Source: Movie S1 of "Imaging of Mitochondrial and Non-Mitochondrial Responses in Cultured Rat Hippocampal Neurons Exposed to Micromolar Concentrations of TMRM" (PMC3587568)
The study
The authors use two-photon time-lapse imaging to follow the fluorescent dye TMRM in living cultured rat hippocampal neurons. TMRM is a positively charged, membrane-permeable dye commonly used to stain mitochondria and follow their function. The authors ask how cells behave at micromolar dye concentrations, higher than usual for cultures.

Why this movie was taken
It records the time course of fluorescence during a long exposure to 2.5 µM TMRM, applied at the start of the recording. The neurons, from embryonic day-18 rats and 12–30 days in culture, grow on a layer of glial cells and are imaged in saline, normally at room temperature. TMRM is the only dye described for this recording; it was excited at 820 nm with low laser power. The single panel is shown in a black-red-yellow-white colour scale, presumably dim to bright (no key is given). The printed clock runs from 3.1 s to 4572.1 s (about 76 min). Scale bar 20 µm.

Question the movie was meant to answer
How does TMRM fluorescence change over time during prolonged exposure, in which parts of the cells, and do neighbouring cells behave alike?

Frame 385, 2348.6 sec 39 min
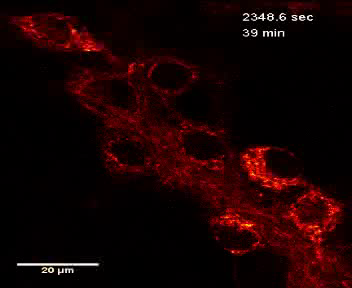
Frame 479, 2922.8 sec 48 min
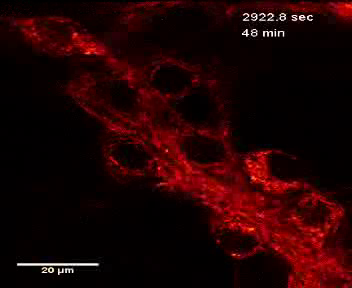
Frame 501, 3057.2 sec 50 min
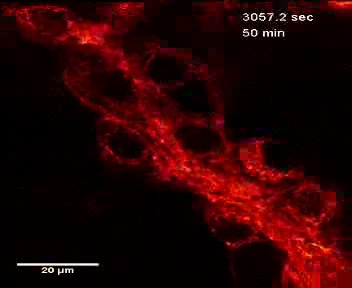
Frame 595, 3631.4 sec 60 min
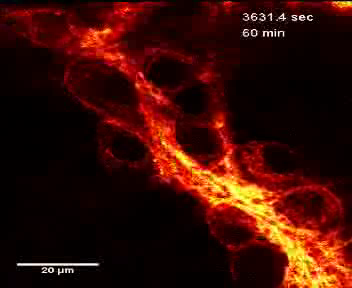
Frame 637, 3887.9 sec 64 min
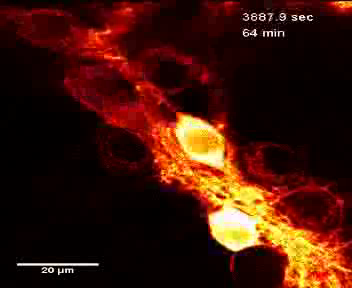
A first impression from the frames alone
The best-loaded somata fade almost to black for about 25 min, then flood to become the brightest cells. Seen: at 39 min the crescent neuron is among the brightest somata. Its granular cytoplasm weakens through 48-60 min and is barely visible at 63-69 min. By 71 min its whole soma is brilliant, and its round neighbour behaves alike. Established: concentrated TMRM self-quenches, and release brightens it by dilution. Inference: the fade may be matrix dye passing deeper into quench while mitochondria stay polarised, so a nearly dark soma could be the most heavily loaded. This gives two opposite brightness changes in one cell without requiring net dye loss. A focal shift near 43-50 min could cause part of the fade, but not the later flood.

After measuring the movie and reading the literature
One dyed neuron dims, then suddenly floods
During a long exposure to a mitochondrial dye, one of eight neurons slowly lost about 60% of its granular glow over half an hour and then abruptly lit up about ten-fold; what made it dim, and where its dye was meanwhile, cannot be told from the movie.

The claim is that the best-loaded neurons darken for about 25 minutes and then flood. I find it clearly in 1 of 8 somata, mildly in 2 more, and not as a rule. The mechanism could not be tested: these darkening cells have no lifetime, potential, uncoupler or z-stack data.

The crescent neuron is real. Its granular cytoplasm holds near 218 (0-765 scale) until 39 min and sinks steadily to 86 by about 69 min, while its nucleus stays at 11-18. At 71 min the soma rises roughly ten-fold. The movie hides a hazard: focus creeps between 43 and 50 min, and at frame 501 the field was re-centred by about ten pixels. The crescent keeps fading after that step with its nuclear edges in place, and Fig. 2a prints it bright at about 34 min and nearly missing at 60. Focus is therefore unlikely to be the main cause, although slow axial drift is not excluded. 'Almost to black' is exaggerated: about 40% of its signal remains.

The round neighbour is not a second case; most of its granule loss falls in the focus change, and its mean then holds until shortly before its flood. In the stable interval the soma mean falls in 3 of 8 cells and holds or rises in 5. A poorly loaded cell fades as strongly as the tapered one, and a well-loaded one does not; load does not predict fade (rho -0.07). Soma signal at 39 min does rank with flood brightness (rho 0.88, p=0.004, n=8), but the relation is post hoc and weaker with granule contrast (0.69) or pre-flood mean (0.52).

A cell that lost two thirds of its granular signal yet floods among the brightest has probably kept dye in a dark form. This is inference, in line with the authors' ratio and lifetime evidence from other cells. The reader's narrower version, deepening quench in still-polarised mitochondria, is not established: FCCP-treated neurons with unstained mitochondria still flooded. In insulinoma cells a fall in mitochondrial dye with a flat nucleus did not mean higher potential. Depolarisation into a dark pool and dye modification remain open.

The other two movies start after loading and show no anticipatory fade. The paper reports the flood, plots only a slight mitochondrial decline and rising whole-cell traces, and never mentions the crescent's fade. What is new is an unremarked detail of a known quench-release phenomenon.

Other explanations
(a) Gradual mitochondrial depolarisation, dye moving to a dark non-mitochondrial pool that later releases: about 25%. For: the paper infers a completely quenched non-mitochondrial pool; toxic dose; calcium rise about 15 min before flood in another culture; slight rise in the crescent's darkest pixels. Against: that rise is tiny beside the granule loss; but transfer into a quenched pool would be invisible.
(b) Dye loss, bleaching or chemical modification in mitochondria, with the flood supplied by other compartments or the bath: about 15%. For: dye present throughout; a rhodamine can be modified inside cells. Against: fade differs by cell under one beam; the load-flood ranking. Bath uptake is argued against by the authors' ratio data, not excluded here.
(c) Focus/stage shift: about 12% as the main cause for the crescent, and probably the larger part of the round neighbour's 43-51 min change. For: plane change and re-centring. Against: a further 40-50% fall afterwards with nuclear edges fixed. Without z-stacks a slow axial drift is not ruled out.
(d) Display or codec: under 5%. It exaggerates blackness, but the regional mean falls and Fig. 2a agrees.

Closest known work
Nearest: PMC3587568 (source, opened). Same movie, flood and quenched-pool idea. Left as new: the measured pre-flood fade of one soma, mild in two more, and a post hoc load-to-flood ranking.
PMC4942067 (opened): rhodamine 123 in quench mode in insulinoma lines; mitochondrial fluorescence falls after oligomycin while nuclear fluorescence is unchanged, read as a falling quench limit without higher potential. Same pattern as the crescent; differs in dye, cell and trigger, and has no spontaneous flood. It warns against reading the fade as deeper polarisation.
PMC8745654 (passages opened): intracellular modification of rhodamine 123 in glioma cells and astrocytes; a possible cause of intensity change; no neurons or flood in the passages read.
PMC4244163, PMC9146742 (not opened, abstract openings only): TMRM photo-induced mitochondrial depolarisation; a different event.

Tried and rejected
Fixed elliptical regions (contaminated by neurites, drift and the 51-min jump) were replaced by drift-corrected, flood-defined, eroded somata. Whole-field registration missed the slow drift, so local windows were used. Tested without support: well-loaded cells fade more (granules rho -0.07, p=0.87; mean -0.48, p=0.23); load predicts flood time (0.29, p=0.49); fade predicts flood time (-0.60, p=0.12); pre-flood mean predicts flood brightness (0.52, p=0.18); pre-flood fade in Movies S2/S3; in-plane granular area explaining flood brightness (0.29). No duplicate neighbouring frames among the decoded ones. Nine literature searches found no report of this fade-then-flood in neurons apart from the source paper's flood; only openly licensed papers are searched.

